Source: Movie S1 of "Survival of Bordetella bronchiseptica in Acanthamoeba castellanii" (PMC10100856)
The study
The authors coculture the respiratory bacterium B. bronchiseptica with A. castellanii, a free-living environmental amoeba, and use bacterial counts and confocal microscopy to ask what happens to the bacteria when they meet it.

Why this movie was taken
It follows live amoebae cocultured with GFP-expressing bacteria. Green is bacterial GFP; grey is the transmitted-light image of the amoebae. No dextran (food vacuole marker) colour is evident in the frames seen. The paper recognises contractile vacuoles, the amoeba's water-regulating compartments, by their large, clear appearance. The bacteria are probably GFP-expressing wild-type RB50; the strain, ratio of bacteria to amoebae and time since infection are not stated for this movie. Single panel, 36 frames. The printed clock runs from 0.00 to 5.60 min, about 0.16 min (10 s) per frame if even; the methods say one picture every 15 s, so the exact interval is unsure. Scale bar 10 µm.

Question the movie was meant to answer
Where are the green bacteria relative to the amoebae and their vacuoles, and does this change over time?

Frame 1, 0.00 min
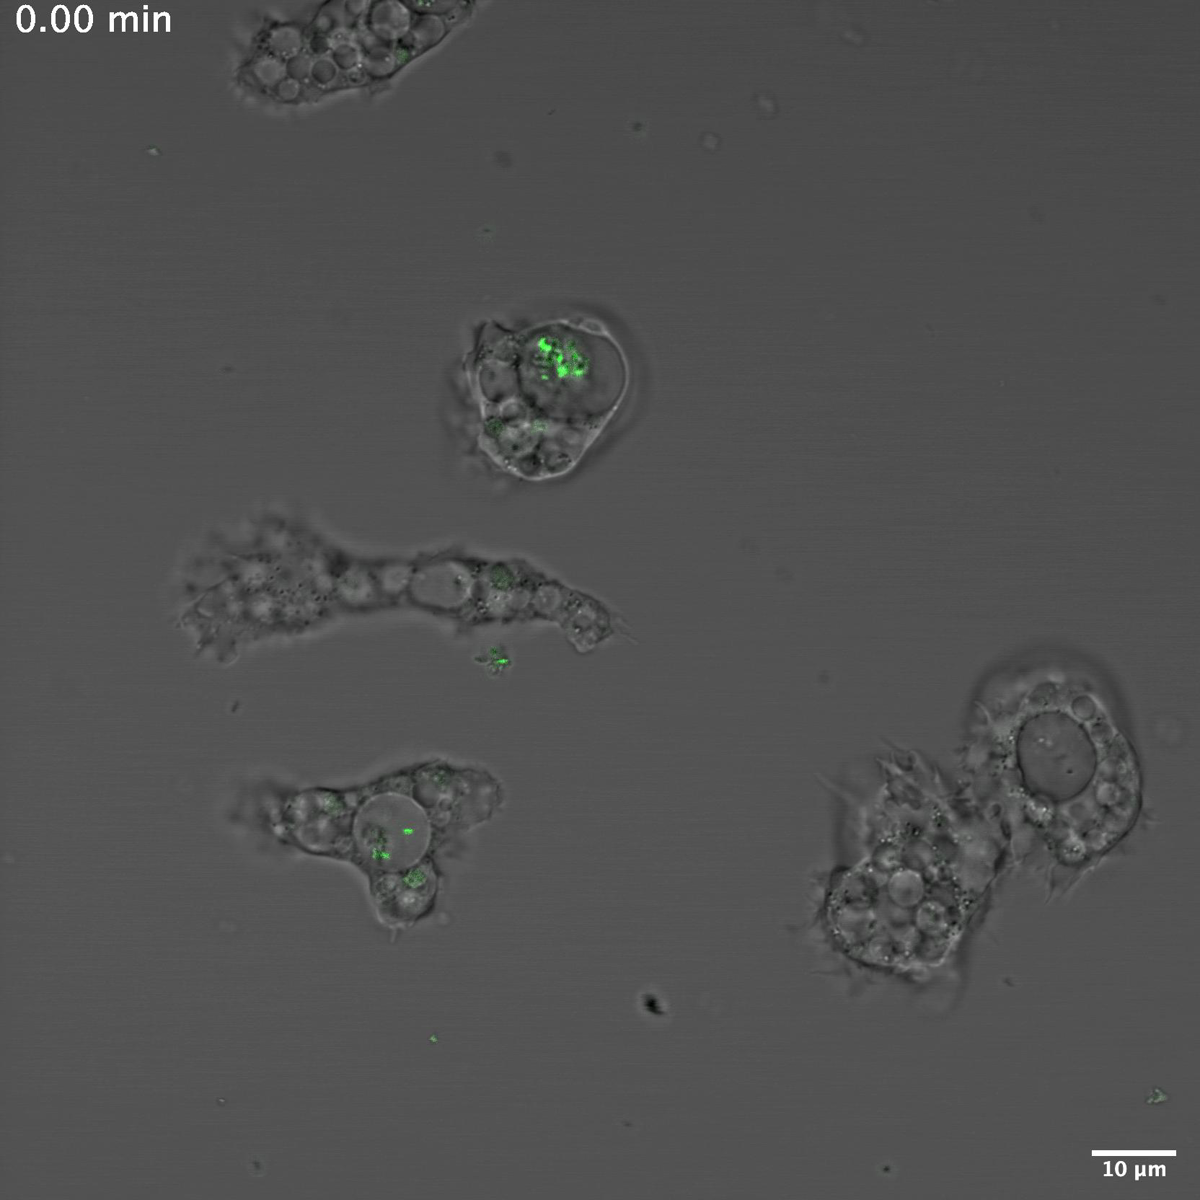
Acanthamoeba feeds by crawling over a surface, engulfing bacteria into food vacuoles and normally killing them there by acidification and digestion. Separately, its contractile vacuole slowly fills with water and then expels it through the plasma membrane, which balances osmotic inflow. The coculture asks whether B. bronchiseptica escapes the digestive route, and in which compartment it sits.

At the start, most of these vacuole-packed trophozoites look active: one is stretched between a broad, spread end and a narrow, probably trailing, end, and others bear spiny acanthopodia. The rounded amoeba holds a brightly GFP-positive cluster of bacteria in one part of a very large vacuole, about 12.5 by 11 µm. The three-lobed amoeba has a distinct rod and a small clump inside a clear, round vacuole about 9 µm across. Their size and clarity fit contractile vacuoles, but swollen phagosomes would look similar; filling and sudden collapse would tell them apart.

Most smaller GFP-positive vacuoles are dim and diffuse, probably from bacteria being digested, though out-of-focus cells or autofluorescence could give the same haze; one in a lobe of the three-lobed amoeba is brighter. The large vacuole of one of the two touching amoebae holds only faint specks, so bacterial load differs between cells. A clump of bacteria beside the elongated amoeba remains outside, available for uptake.

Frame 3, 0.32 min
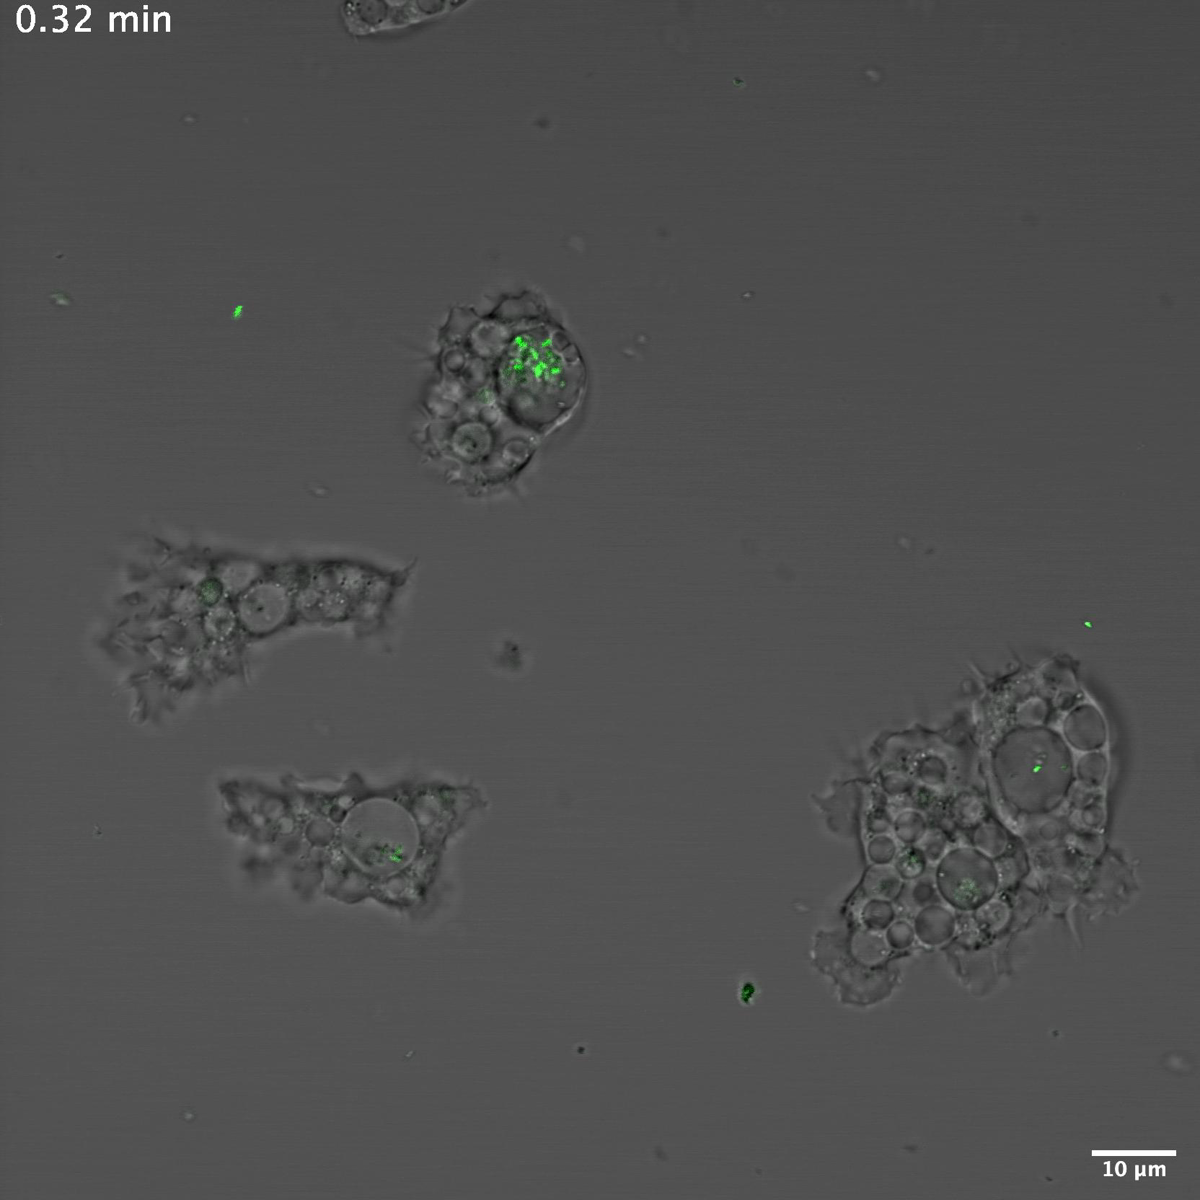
The elongated amoeba is crawling with its broad end leading, confirming that the narrow end is its tail. The front advances about 9 µm while the tail is drawn in more than 20 µm, probably by actin assembly ahead and myosin II contraction behind. Its large vacuole, squeezed oval in the narrow neck, rounds up as the cell shortens. A dim GFP-positive vacuole now lies ahead of it rather than behind, probably carried by streaming cytoplasm unless it is a different vacuole. The nearby bacterial clump is left behind uneaten, apparently dropping out of focus.

The rounded amoeba's bacteria-bearing vacuole is narrowing without a sudden collapse, from about 12.5 to 10 µm wide, as the cell outline changes from smooth and rounded to spiny and spread. That could be fluid loss, or a section now passing nearer the cell's attached side. Its GFP-positive bacteria rearrange within the vacuole, suggesting a fluid lumen. The large vacuoles of the three-lobed and touching amoebae stay full. One of the touching amoebae now shows a bright bacterium in its large vacuole, more likely rotating into focus than newly entering. The three-lobed amoeba draws in its lower lobe, while its vacuole stays about 9 µm wide.

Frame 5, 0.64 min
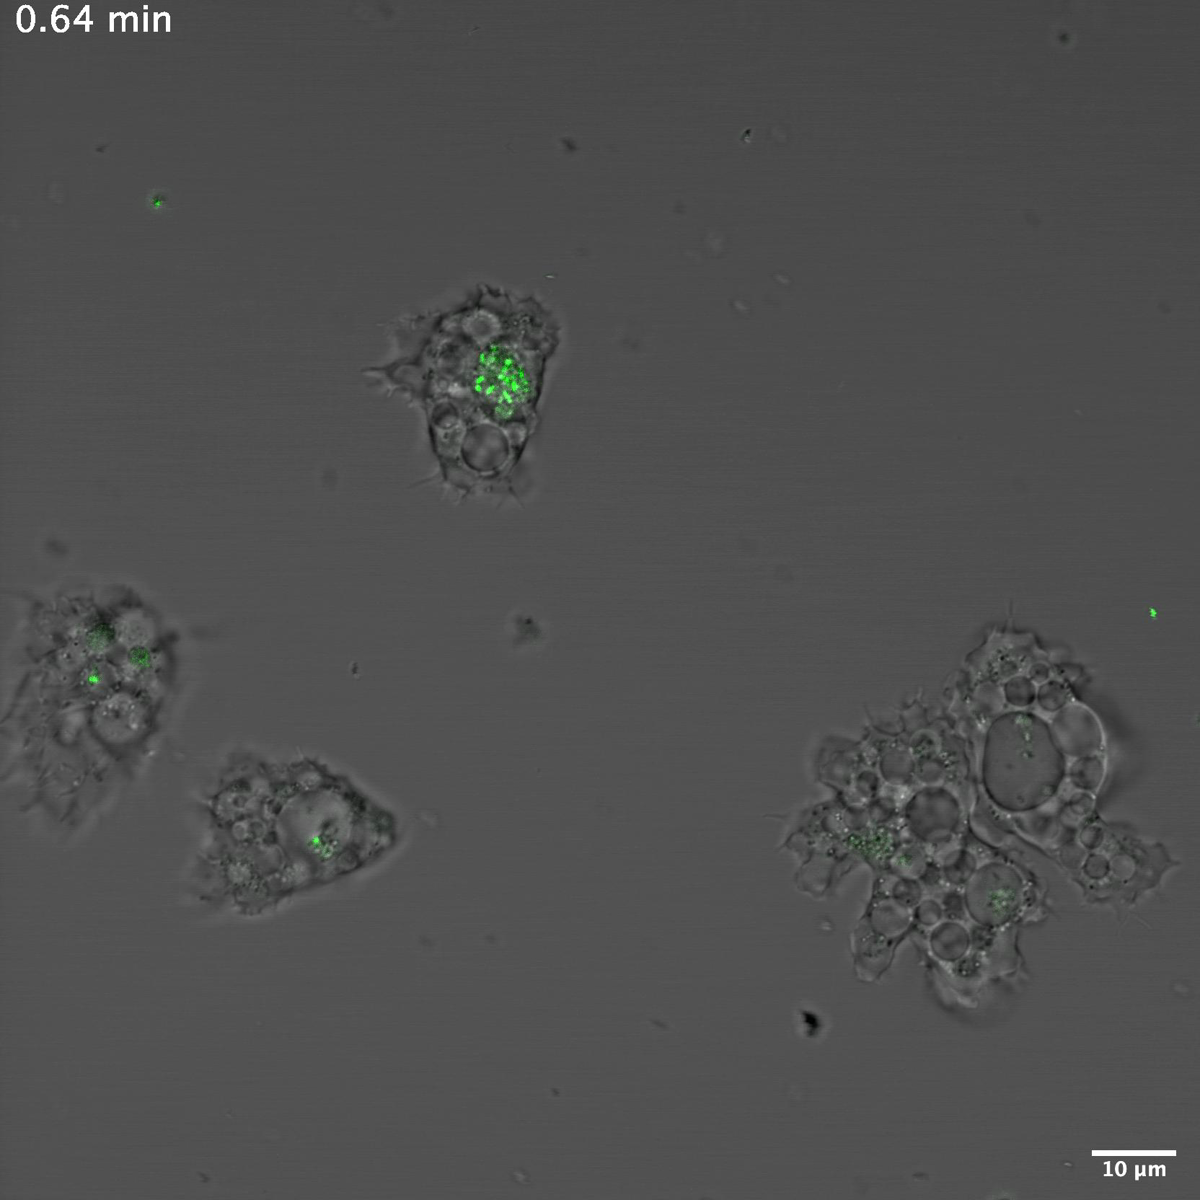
The rounded amoeba's bacteria-bearing vacuole keeps shrinking around its bacteria. It was about 10 µm wide at 0.32 min and about 8.5 by 10 µm, with a clear lumen on one side, at 0.48 min; by 0.64 min the GFP-positive bacteria fill a compartment about 6.5 by 9 µm, and no bacteria appear outside. The narrowing is spread over several frames, whereas contractile vacuoles typically discharge within seconds, so this does not look like a single emptying. Slow fluid loss is possible. More of the cluster comes into view and the cell margin turns spiny at the same time, so the section may instead be moving toward a vacuole floor where bacteria have gathered. A neighbouring clear vacuole widens from about 4.5 to 6 µm, by filling or by the same shift. The cell also pushes out a pointed projection.

The elongated amoeba pulls in its remaining tail, almost 30 µm in 20 s, and rounds up while advancing. It now shows several GFP-positive vacuoles, so the one I took to be carried forward may have been a different vacuole. The large vacuoles of the three-lobed and touching amoebae stay full.

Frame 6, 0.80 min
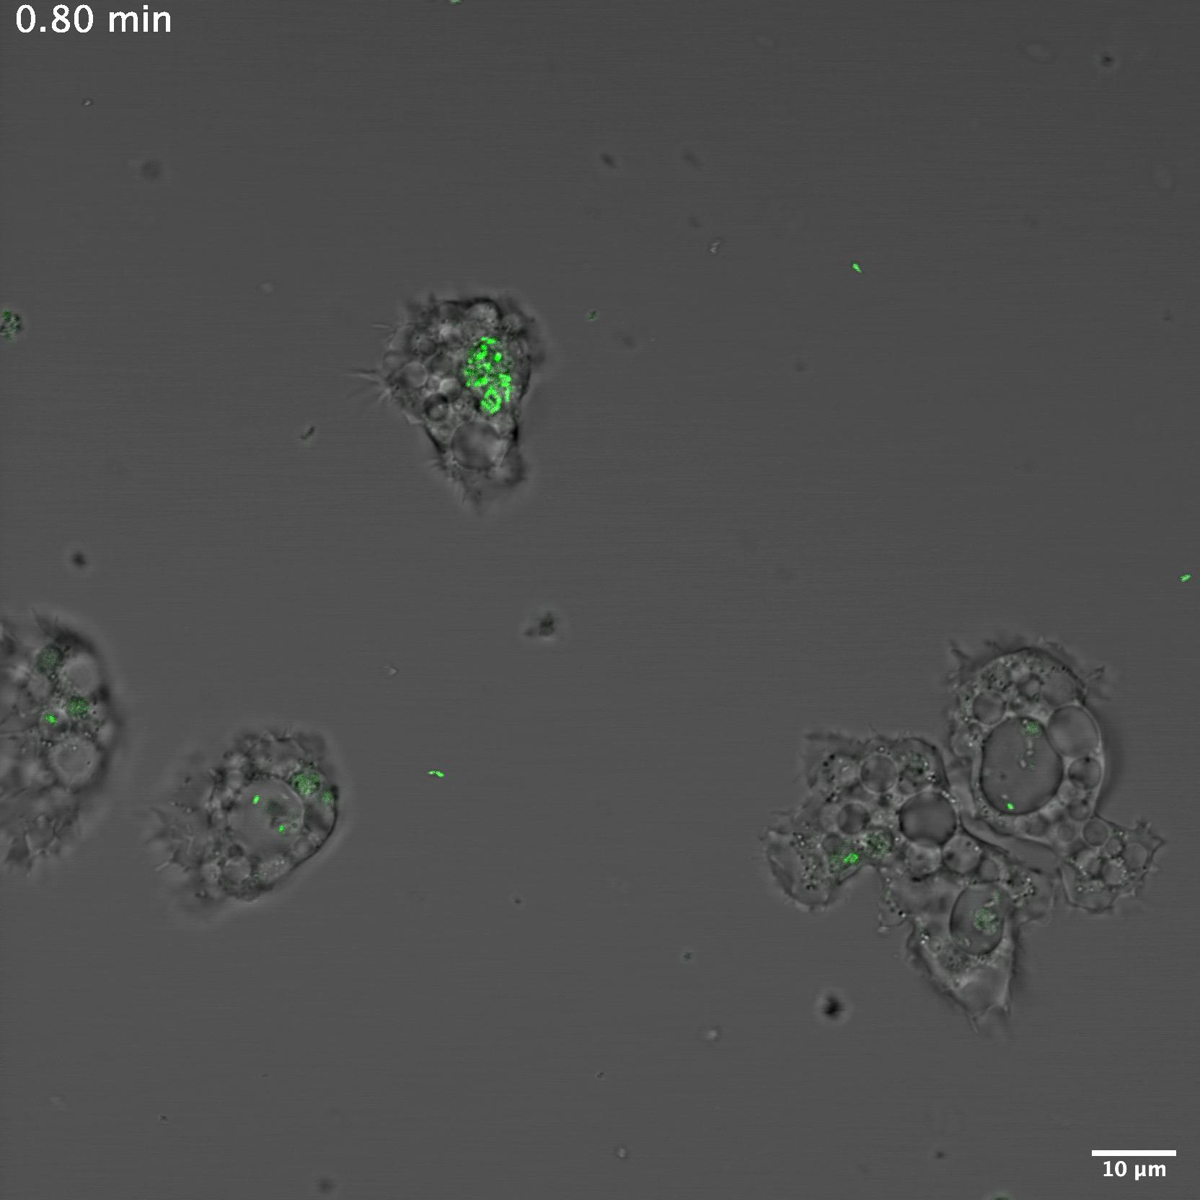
The rounded amoeba's GFP-positive bacteria are probably held in at least two adjoining compartments. The dim vacuole under the main cluster at 0.64 min has apparently become a bright ring of bacteria about 3 µm across, most likely by coming into focus. GFP summed over the cluster rises by about 30% in 10 s, far too fast for bacterial growth, so more bacteria have entered the optical section. That favours a section shift as part of the vacuole's apparent shrinkage, although the lumen has not returned and fluid loss remains possible.

The three-lobed amoeba withdraws its pointed end by about 7 µm and rounds up, probably through cortical actomyosin contraction. Its large vacuole stays about 9 µm wide, but the clustered bacteria now appear as two bright bodies almost 5 µm apart, fitting free movement in a fluid lumen. A separate dim GFP-positive vacuole lies beside it, possibly a digestive one; nothing shows exchange between them. One touching amoeba likewise has a bright bacterium at a new place in its large vacuole.

The formerly elongated amoeba keeps crawling away, carrying its GFP-positive vacuoles with it.

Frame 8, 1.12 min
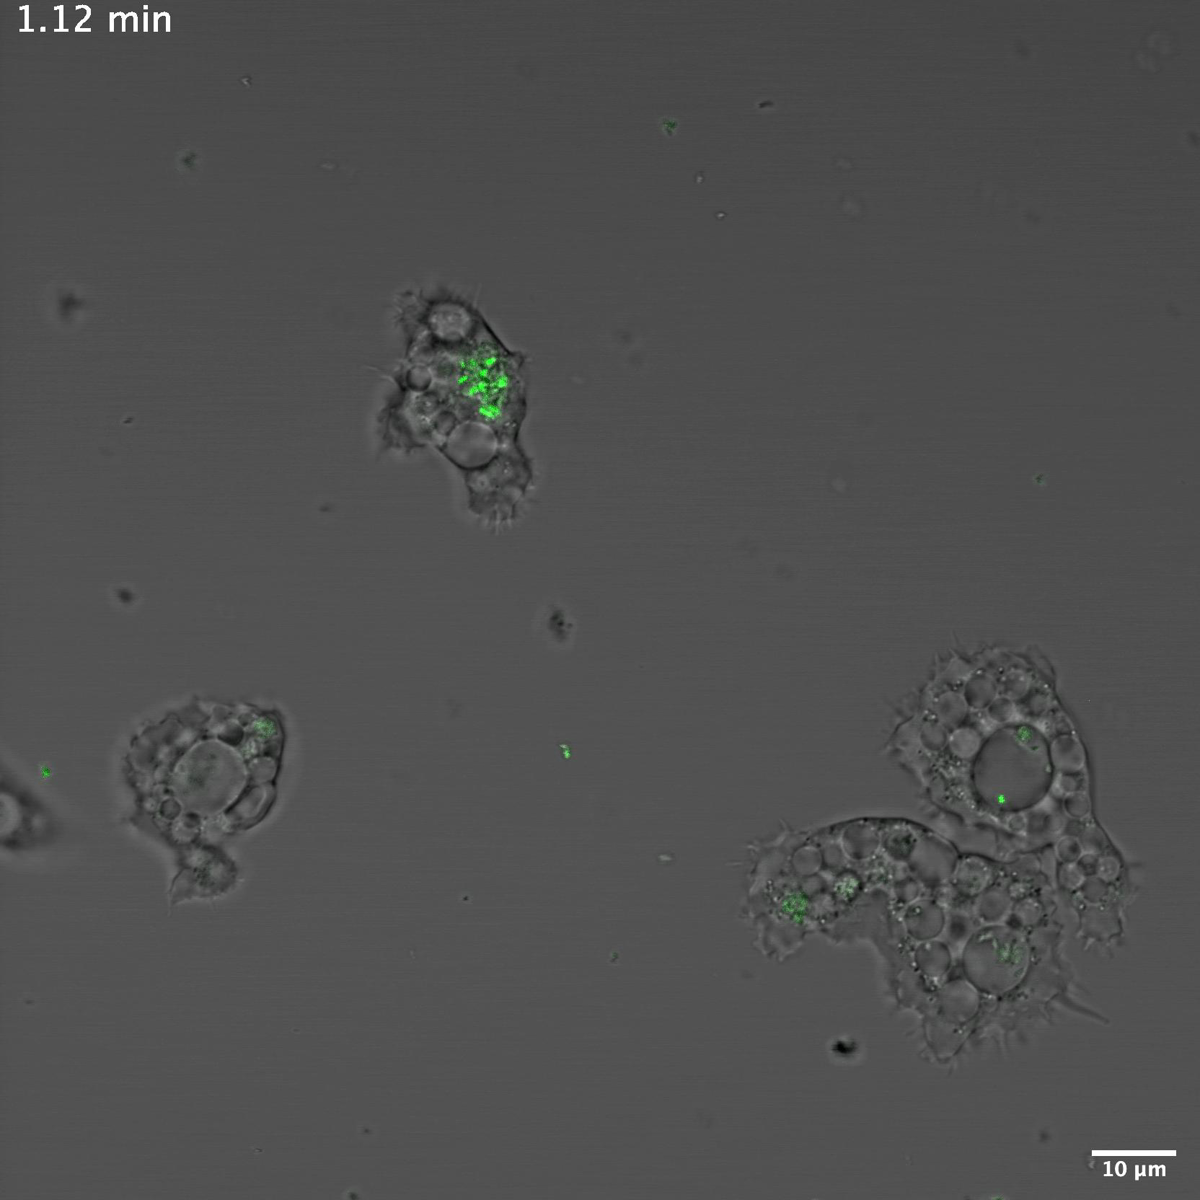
The bacteria in the three-lobed amoeba's large vacuole are probably moving through its fluid rather than leaving. Its two bright bodies give way to one near the wall, then to a faint haze, while the vacuole stays about 8 to 9 µm wide. With no collapse and no bacteria emerging, drift or swimming out of the optical section is the simplest explanation. One touching amoeba's bright bacterium likewise vanishes at 0.96 min and reappears near the vacuole wall, strengthening the focus reading over new entry.

The rounded amoeba pushes a broad, spiny-edged pseudopod past its bacteria-free clear vacuole, probably by actin assembly. The ring of bacteria is no longer distinct, but the main cluster persists without a large fluid lumen returning. The clear vacuole remains about 6 µm wide, so my suggestion that it was filling gains no support.

The lower touching amoeba spreads its pointed end into a broad margin, while the formerly elongated amoeba has almost crawled out of view.

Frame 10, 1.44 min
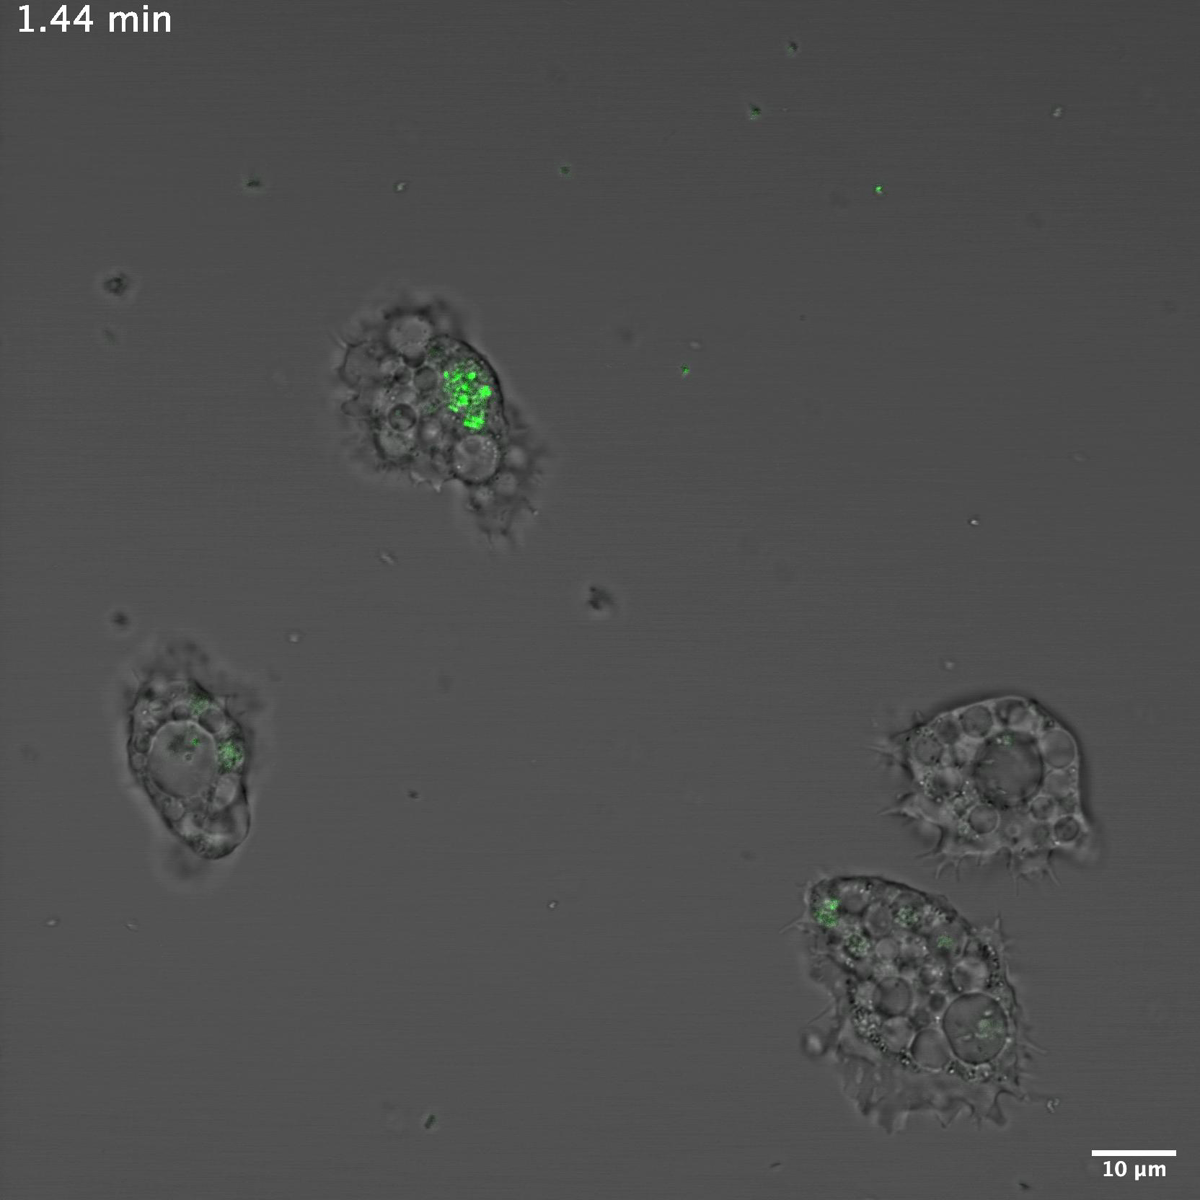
The two touching amoebae separate, showing that their contact was not stable. The upper cell pulls in its pointed end, while the lower cell withdraws its side arm and keeps spreading a spiny front away from its neighbour. Cortical myosin II contraction probably drives the retractions, with actin assembly at the front. The lower cell's large vacuole, about 8 µm wide, holds scattered GFP-positive bacteria and stays full. The upper cell's narrows from about 10.5 to 9 µm as its bright bacterium fades to faint specks, which fits a round vacuole beginning to slip out of the optical section, though some fluid loss is possible.

The three-lobed amoeba draws in its lower lobe and becomes oval. A GFP-positive speck reappears in its large, still full vacuole, supporting my view that the bacteria had not left. Two smaller compartments beside it hold dim GFP, possibly digestive vacuoles.

The rounded amoeba broadens, and small vacuoles now lie in its new pseudopod, probably carried by streaming cytoplasm. Its bacterial cluster stays about 5 to 6 by 8 µm, with distinct rods and no refilling lumen.

